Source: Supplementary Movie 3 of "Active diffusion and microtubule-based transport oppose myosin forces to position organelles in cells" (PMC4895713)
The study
The authors use live-cell imaging, drugs, mutants and mathematical modelling to ask how peroxisomes and lipid droplets are positioned in hyphae of the fungus Ustilago maydis, and what microtubules, F-actin and their motors do in this. Each hypha is a single elongated cell that grows at one end, the tip.

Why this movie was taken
It is part of the basic description of myosin-5, an actin-based motor, in living hyphae. Three copies of GFP are fused to the native myo5 gene (strain AB33G3Myo5), so the signal reports the myosin-5 heavy chain. No drug treatment is mentioned for this movie. There is one panel, contrast-inverted, so darker means more fluorescence. The tip is at the right, as labelled. The red box marked "Bleach" in the first frame shows the photobleached region. There are 100 frames, about 0.25 s apart; the printed clock runs from 00.000 to 24.768, apparently in seconds. The scale bar is labelled 5, presumably µm.

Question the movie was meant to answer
Does myosin-5 move in the hypha and, if so, where in the cell and in which direction?

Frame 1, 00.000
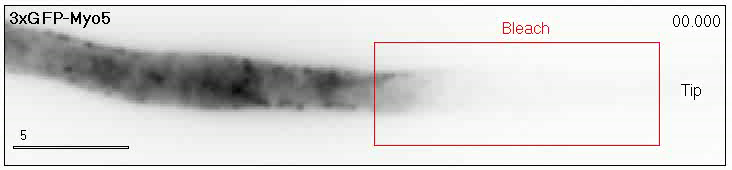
This hypha is a single cell that grows at its tip, which needs a steady supply of membrane and wall-building enzymes. Myosin-5 is a two-headed motor that, in other work, walks toward the barbed ends of actin filaments. In fungal hyphae the cables are most likely nucleated by formins at the apex, so these ends mostly face the tip and the cables serve as tracks for vesicle delivery [PMC4860496], alongside kinesins and dynein on microtubules. Here 3xGFP on the native gene reports the heavy chain, whether it is walking, bound to cargo or free in the cytoplasm.

Bleaching has silenced GFP in the last 10 to 11 µm of the cell, presumably without removing the motors. Any accumulation of myosin-5 already at the apex is therefore now invisible, and most signal that appears there should be protein arriving from behind.

At this moment the apical stretch shows almost no signal, apart from a fading shoulder about 2 µm inside the box with two puncta along one margin, probably unbleached protein diffusing in or a soft bleach edge. Behind it, myosin-5 forms a diffuse pool with small puncta, many along the cell periphery, suggesting motor clusters or motor-loaded vesicles near cortical actin. A larger dense region lies deeper, its identity unclear. One frame cannot show which puncta move.

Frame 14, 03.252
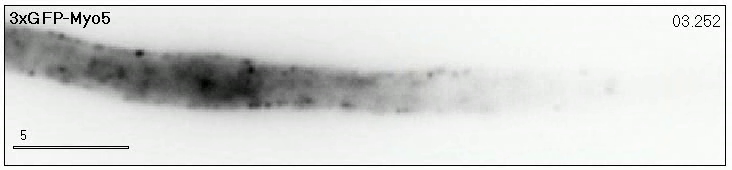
Myosin-5 is re-entering the bleached part of the cell within about 3 s, as a haze and as moving puncta. The haze grades several micrometres toward the tip without a sharp front, as expected if a mobile pool spreads forward by diffusion.

The puncta run tipward along the margins. One just inside the bleach boundary advances in every frame between 2.0 and 3.25 s, about 1.0 µm at roughly 0.8 µm/s, and another covers about 0.7 µm between 0.5 and 1.5 s at a similar pace. On the opposite margin, behind the boundary, puncta also move forward at about 0.8 to 1.2 µm/s. Steady steps in one direction fit motors walking along cortical actin better than diffusion. On the rear margin, a patch advances about 0.6 µm, then stalls and fades, perhaps by detaching.

Myosin-5 is already gathering at the apex: a faint spot about 1 µm behind the tip at 2.0 s gives way to a small cluster just under it by 3.0 s, when the apex is about twice as dark as the cytoplasm behind. A run from the bleach edge would need over 3 µm/s, so these first motors may instead have come from farther forward in the shoulder, survived bleaching, or bound from the diffusing pool.

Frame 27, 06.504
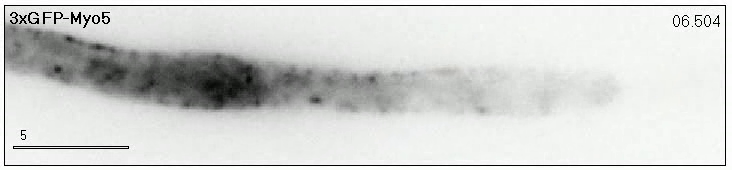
Myosin-5 now labels the whole bleached part of the cell faintly, outlining its rounded apex, and a fast cortical run toward the tip is visible. One punctum on the margin of the bleached region travels about 1.7 µm tipward between 4.25 and 5.25 s, stepping forward in each frame and slowing as it goes. At about 1.7 µm/s this is too directed for diffusion and fits a motor walking on cortical actin. On the other margin, a punctum advances about 0.7 µm between 4.5 and 6.0 s, near 0.5 µm/s.

The first apical cluster does not last. It stays about twice as dark as the cytoplasm behind it until 4.0 s, then fades by about 5 s, perhaps because it disperses, leaves focus or bleaches. By 6.5 s only a diffuse apical haze remains, with no clear enrichment over the cytoplasm just behind. Meanwhile the haze spreads forward without a sharp front, consistent with unbound motors diffusing.

Not all motors are travelling: a punctum at the front edge of the dense region stays put, and another about 6 µm behind the apex holds its place for about 2 s, probably tethered or stalled.

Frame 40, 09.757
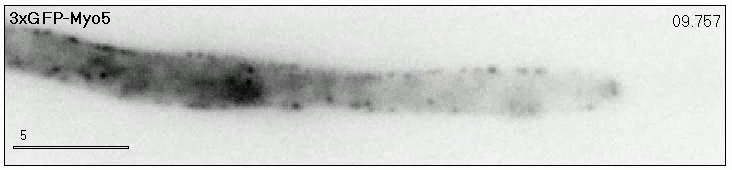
Myosin-5 is moving tipward along the cortex and beginning to concentrate at the growing apex. Behind the bleach boundary, one punctum leaves the front edge of the dense region at about 6.75 s and advances almost frame by frame for some 2 µm, at first near 0.7 µm/s. In the bleached region, two puncta on the same margin each move about 0.9 µm between 7.0 and 9.5 s, near 0.35 µm/s, and on the opposite margin a punctum moves about 0.9 µm before slowing. The shared direction and steady pace fit walking on cortical actin whose barbed ends face the tip.

At the apex, a faint spot at about 7 s becomes a few small spots by 7.5 s and a distinct crescent by 9 s, up to about 1.8 times as dark as the cytoplasm just behind it. Free diffusion alone would not create a local peak beyond a paler region, so motors are probably held on tip actin or tip vesicles.

Some of the pool is not travelling: a hazy patch about 4 µm behind the apex builds up without advancing, and the punctum at the front of the dense region remains in place. The dense region stays nearly twice as dark as the cytoplasm ahead of it, so selective export from it is not evident.

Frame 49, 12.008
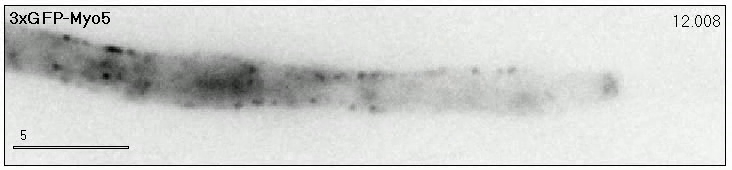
Myosin-5 is being delivered along the cortex and retained at the growing apex. A punctum on one flank of the tip moves about 0.65 µm toward the apex between 10.25 and 11.0 s, near 0.9 µm/s, and merges into the apical signal. This is direct, if short, support for motor arrival by directed movement. The apex then stays about 2.4 times as dark as the cytoplasm just behind, as small spots at 10.5 s and a compact patch by 12.0 s, which suggests capture on tip actin or by vesicles waiting to fuse.

Farther back, several puncta travel tipward together. The one that left the dense region advances another 0.7 µm at about 0.3 µm/s; near the bleach boundary another covers 0.5 µm at 0.4 µm/s; and in the bleached region two more move at about 0.25 to 0.4 µm/s. On the opposite margin, a punctum ahead of the dense region also moves forward. They follow one another in file, as expected for motors sharing cortical actin tracks.

The fixed punctum at the front of the dense region holds its place, then weakens near 12 s. The dense region keeps its contrast with the cytoplasm ahead, so its paling in some frames says nothing about export.

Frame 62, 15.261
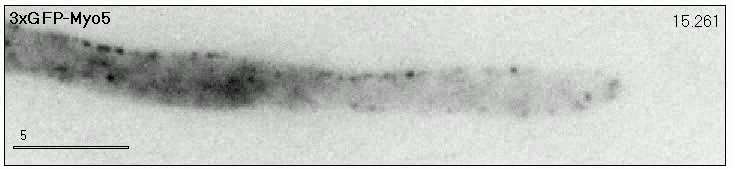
Myosin-5 at the growing apex is reorganising while cortical puncta keep travelling toward it. The apical crescent peaks at 12.5 s, over three times as dark as the cytoplasm behind, becomes a loose cluster by 13.0 s and has nearly lost its enrichment by 14.0 s. From 14.25 s, discrete spots occupy the last 2 µm or so, with only some at the apex itself. Retention there looks brief and renewable; the subapical spots could be motors released from the apex, new clusters arriving, or ones shifting into focus.

Along one margin, puncta move in file. Near the bleach boundary one advances from about 11.5 to 13.5 s at roughly 0.6 µm/s, while the leading punctum of the row moves only about 0.45 µm between 12.75 and 15.25 s, near 0.2 µm/s. Two followers well behind the boundary go at about 0.2 to 0.3 µm/s. On the opposite margin, a punctum ahead of the dense region covers about 1.1 µm by 14.25 s at 0.4 µm/s. These sustained tracks fit walking on cortical actin at different loads or with pauses.

Within the dense region, a punctum strengthens at the same spot as the earlier fixed one, suggesting a lasting docking site.

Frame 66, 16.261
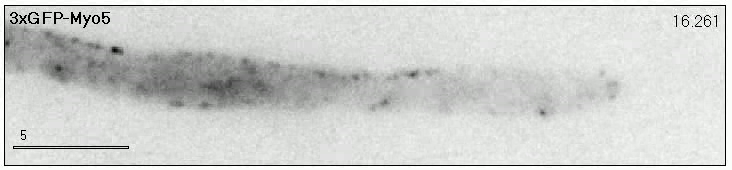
Myosin-5 along the cortex is catching up with slower clusters ahead. On the margin well behind the bleached region, the middle of three puncta moves about 0.4 µm tipward between 15.26 and 15.76 s, in two successive steps, and joins the stationary punctum ahead. That is about 0.9 µm/s, compatible with a motor walking along cortical actin into a paused cluster, and the combined cluster becomes stronger, as expected if the motors add up. It then stays put.

The leading punctum inside the bleached region moves less than 0.1 µm over this second; its strength dips at 16.0 s and recovers at 16.26 s, so the faint spots up to about 1 µm ahead need not have come from it. On the opposite margin, a punctum sharpens about 3 µm behind the apex at 16.26 s without a visible approach, so it may have assembled there or come into focus.

The apex remains about 1.7 times as dark as the cytoplasm behind until about 16.0 s, while the subapical spots on one flank weaken. On the other flank, a faint spot edges about 0.2 µm toward the apex, which suggests slow delivery continues.

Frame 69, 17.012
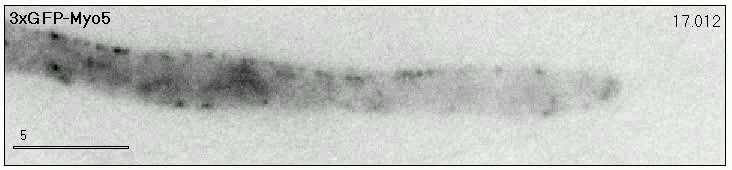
Myosin-5 is paused at several cortical sites while one cluster in the bleached region moves on. The combined cluster on the rear margin holds its position throughout, as does a punctum on the opposite margin behind it, so both are docked over this interval. Another strong punctum appears further back on the first margin within 0.25 s at 17.012. Without a visible approach, it could be a cluster coming into focus or motors binding locally; the whole cell also looks darker in this frame.

Inside the bleached region, the leading punctum of the row advances about 0.3 µm in 0.75 s, near 0.4 µm/s, after barely moving over the previous second. Such a switch fits a motor cluster that pauses and then walks again along cortical actin.

Near the tip, the punctum about 3 µm behind the apex is gone by 16.512, and only weaker signal returns there later. Another builds on the opposite margin at a similar distance and stays put. Apical myosin-5 changes from separate spots to a crescent by 16.762 while remaining about 1.5 times as dark as the cytoplasm behind, so it rearranges within the tip rather than emptying and refilling.

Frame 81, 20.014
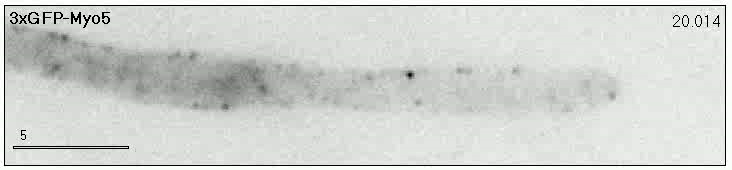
Myosin-5 builds one strong cortical cluster inside the bleached region, roughly 9 µm behind the apex, that itself creeps tipward. A marked punctum there at 19.0 s is followed by a close pair at 19.5 s; by 19.8 s the rear member has apparently closed the gap of about 0.35 µm, and one very strong punctum remains at 20.0 s. Motors probably catch up with a slower cluster or cargo, though sharpening into focus is possible. The cluster moves only about 0.2 µm in the last second. The earlier leading punctum had already moved a further 0.35 µm ahead before fading.

Elsewhere the same slow advance continues. About 2 µm behind the cluster, a punctum shifts about 0.25 µm in 2 s. The rear-margin cluster starts moving, covers about 0.35 µm between 17.0 and 18.0 s, then stops and vanishes soon after 19 s. On the opposite margin, beside the dense region, a punctum travels about 0.9 µm in 3 s, near 0.3 µm/s. One behind the bleach boundary stays fixed until about 19.75 s, then is lost.

Apical myosin-5 compacts at 17.5 s, fades from 19.0 s and returns as a small punctum by 20.0 s, suggesting renewable capture. The last frame is paler throughout, so its general dimming is not evidence of release.

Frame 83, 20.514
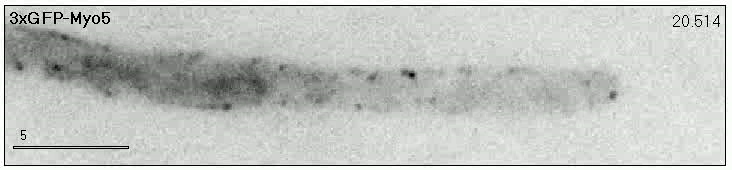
Myosin-5 hardly travels over this half second, at the cortex or at the growing apex. The strong cortical cluster about 9 µm behind the tip shifts about 0.1 µm tipward, which matches its slow advance over the previous second, near 0.2 µm/s, rather than a fixed dock. The motors probably pull a load or are slowed by their neighbours. At 20.514 s a weaker punctum appears about 0.35 µm behind it, with no visible approach. It could be a new arrival, local binding, or part of the cluster separating, so the merging seen at 20.0 s may not be lasting.

The small apical punctum holds its place on one flank of the tip and strengthens already at 20.264 s, supporting local capture there. The stronger overall signal at 20.514 s also affects the dense region, so that change is not good evidence of recruitment. On the margin opposite the strong cluster, one punctum fades while another, about 2.5 µm further back, sharpens and stays put; that separation is too large to read as one moving motor.

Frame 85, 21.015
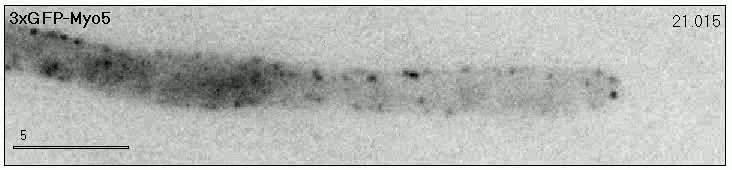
Myosin-5 moves little along the cortex over this half second, and capture at the growing apex now involves more than one cluster. The apical punctum keeps its place, while a second appears about 0.7 µm across the tip at 20.765 s and persists, though weaker, at 21.015 s. Motors have probably bound several patches of tip actin or several docked vesicles. A fainter spot on the same flank, about 1 µm behind the tip, edges some 0.2 µm toward the apex, suggesting slow delivery.

The strong cluster about 9 µm behind the tip stays in place while its weaker neighbour closes from about 0.35 to 0.26 µm behind it. Two motor clusters on one track, the rear one catching up, would explain this, although the shift is near the limit of what can be resolved. Far behind the bleached region, a row of cortical puncta roughly 0.5 µm apart appears by 20.765 s, suggesting motors spaced along a shared actin track, although refocusing could have revealed it.

On the opposite margin near the bleach boundary, a punctum stays within about 0.1 µm, so paused motors remain common.

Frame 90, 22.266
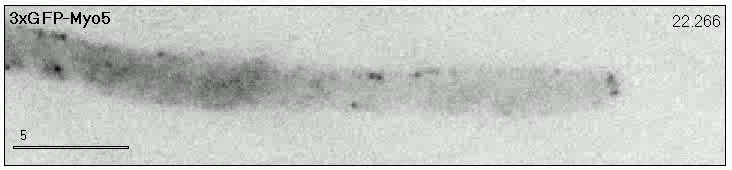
Myosin-5 clusters keep creeping tipward along the cortex while capture at the growing apex continues. The strong cluster about 9 µm behind the tip is two puncta 0.3 µm apart at 21.265 s. The rear one is gone by 21.515 s, while the front one persists and moves on, about 0.2 µm from 21.0 to 22.25 s. Motors in the rear member have probably let go or faded, and the rest keep walking slowly. The row reaching about 2 µm ahead at 21.765 s was already present more faintly, so it is not motors released from this cluster.

About 2 µm behind, another punctum strengthens at 21.765 s with little movement and at 22.266 s separates into two, about 0.35 µm apart, perhaps as some motors move off. On the far rear margin, a punctum advances about 0.25 µm in a second, so the spacing of that row changes because its members move independently.

At the apex, the two separate spots persist with changing strength and become a short crescent by 22.266 s, about 1.7 times as dark as the cytoplasm behind. A third spot slides about 0.1 to 0.2 µm along the flank toward them before fading, which supports continued delivery.

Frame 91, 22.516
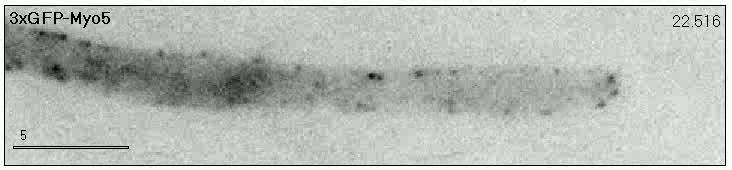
Myosin-5 is still held at the growing apex, and its binding there resolves into separate sites. The short crescent becomes discrete puncta: the two existing ones barely move, and a third appears on the opposite flank of the tip, about 0.8 µm from its nearest neighbour. Motors have probably engaged several patches of tip actin or several docked vesicles. A 0.25 s gap cannot distinguish arrival from local binding or refocusing.

The strong cortical signal about 10.5 µm behind the apex remains a close pair of puncta about 0.35 µm apart, and a weaker punctum about 2 µm ahead moves less than 0.1 µm. Over one 0.25 s step, this cannot separate docked motors from motors walking at about 0.2 µm/s. On the opposite margin, a compact punctum gives way to a diffuse streak just ahead, perhaps motors letting go or spreading along actin.

Faint puncta also emerge along both margins nearer the tip, and the front of the dense region darkens. The whole cell is darker in this frame, so neither change is firm evidence of recruitment.

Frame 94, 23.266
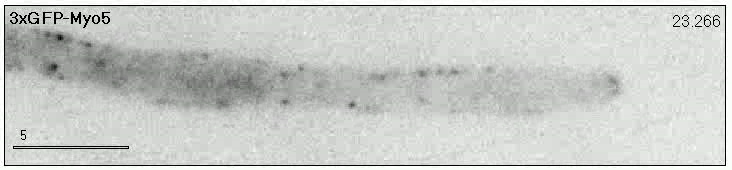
Myosin-5 is unloading from part of one cortical cluster while the rest moves on. Of the pair about 10.5 µm behind the apex, the rear punctum holds until 22.766 s, then loses most of its signal by 23.016 s. The front one stays strong and shifts slightly tipward, by about 0.1 µm at 23.266 s. The two evidently behave independently, as separate motor clusters on one track would.

Ahead of them, puncta roughly 0.7 µm apart line the same margin. The nearest, about 2 µm ahead, moves about 0.2 µm over this interval, near 0.2 µm/s, while those beyond it keep their places. Motors from the rear cluster would have needed about 10 µm/s to reach the farther ones, and some were already faintly present, so local binding or refocusing explains their sharpening better.

On the opposite margin near the bleach boundary, one punctum returns at 23.016 s and strengthens in place, while weaker neighbours come and go, so neighbouring sites turn over independently.

Apical myosin-5 draws back into a crescent as the third flank punctum fades, so that binding was brief. The general paling at 23.266 s affects the background too and is not evidence of export from the dense region.

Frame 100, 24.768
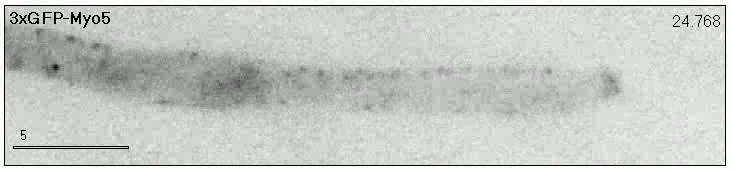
Myosin-5 is reaccumulating at the growing apex: the crescent contracts at 24.267 s and becomes a dense patch by 24.768 s, about twice as dark as the cytoplasm behind. The rest of the cell is paler in that last frame, which makes local capture the likely reading, probably on tip actin or docked vesicles.

Along the cortex, several clusters advance slowly in the same direction. The front punctum near the bleach boundary moves about 0.4 µm tipward in 1.5 s, and one on the rear margin about 0.35 µm, both near 0.2 to 0.3 µm/s. The punctum about 2 µm ahead gains 0.1 µm and then stops, and a strong one on the opposite rear margin barely moves. Some motors therefore walk slowly, perhaps against a load, while others are tethered.

Near the bleach boundary on the opposite margin, one punctum disappears as a spot about 1 µm ahead strengthens; since that spot was already present, handover is uncertain. Along the other margin, a row of puncta extends to about 3 µm behind the apex, suggesting a shared actin track.

Overall, myosin-5 refills the bleached part of the cell as a diffusing pool and as puncta that move tipward along the cortex, and it gathers at the tip.

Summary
Hyphae grow at one end. In other work, myosin-5 walks along actin, carrying secretory vesicles toward the growing tip. Bleaching hid the existing motors in roughly the last 10.5 µm of this cell, so most returning signal must come from behind.

By about 3 s a haze had spread forward without a sharp front, as expected for diffusing, unbound motors. By 6.5 s faint signal filled the bleached region. From the first seconds, puncta also moved tipward along both margins. A first small apical cluster made the apex twice as dark as the cytoplasm behind it at 3 to 4 s, then faded. Lasting enrichment began at about 7.5 s and exceeded threefold at 12.5 s, which requires local binding, probably to tip actin or docked vesicles. The apical pool then alternated between patch, crescent and separate spots, weakening around 14 and 19.5 s.

Cortical puncta moved in file, paused, joined slower clusters ahead, or faded; a few stayed fixed. The whole cell lost much of its signal to imaging, and several abruptly paler frames, background included, reflect display contrast rather than myosin-5.

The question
Yes: myosin-5 moves, mainly along the cell cortex and mainly toward the tip. Of the puncta tracks lasting about 3 s with measurable movement, 81 went tipward and 6 rearward; the rearward ones were short and on one margin. One punctum advanced about 4 µm between 6.75 and 17.0 s. Speeds were mostly 0.2 to 0.8 µm/s, with a fast run of about 1.7 µm/s at 4.25–5.25 s. One punctum moved along the flank and merged with the apical pool at 10.25–11.0 s.

Steady movement in one direction along the cortex is what walking on tip-oriented actin would give, but no actin marker or drug is shown here, so the track is inferred. Bleached motors leaving the tip would be invisible, so return transport cannot be excluded. In *Aspergillus nidulans*, myosin-5 puncta move both ways and pause, and its concentration at the tip needs F-actin [PMC3281053].

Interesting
1. The apex was labelled early. Walking from the bleach edge at 1 µm/s would take about 10 s, yet a cluster lay at the tip by 3 s and lasting enrichment began at 7.5 s. Diffusion followed by capture, fast runs from the shoulder of unbleached protein, or motors that survived bleaching may contribute. Moderate confidence. Compare recovery after disrupting F-actin and in a motor-dead mutant.

2. The cortical puncta slow down. Typical tipward speed falls from about 0.6–0.75 µm/s in the first 7 s to 0.35–0.4 µm/s and then 0.2–0.35 µm/s after 16 s, on both margins. Illumination damage, heavier loading or crowding could explain it; so could easier detection of slow puncta later. Moderate confidence in the slowing, low in its cause. Repeat with less light and shorter exposures.

3. A dense region about 16–18 µm behind the tip persists, nearly twice as dark as the cytoplasm ahead, with a fixed punctum at its front edge. It could be a motor reservoir, cytoplasm around an organelle, or thicker cytoplasm. Low confidence. Co-image nuclear and organelle markers with free fluorescent protein, and bleach this region alone.

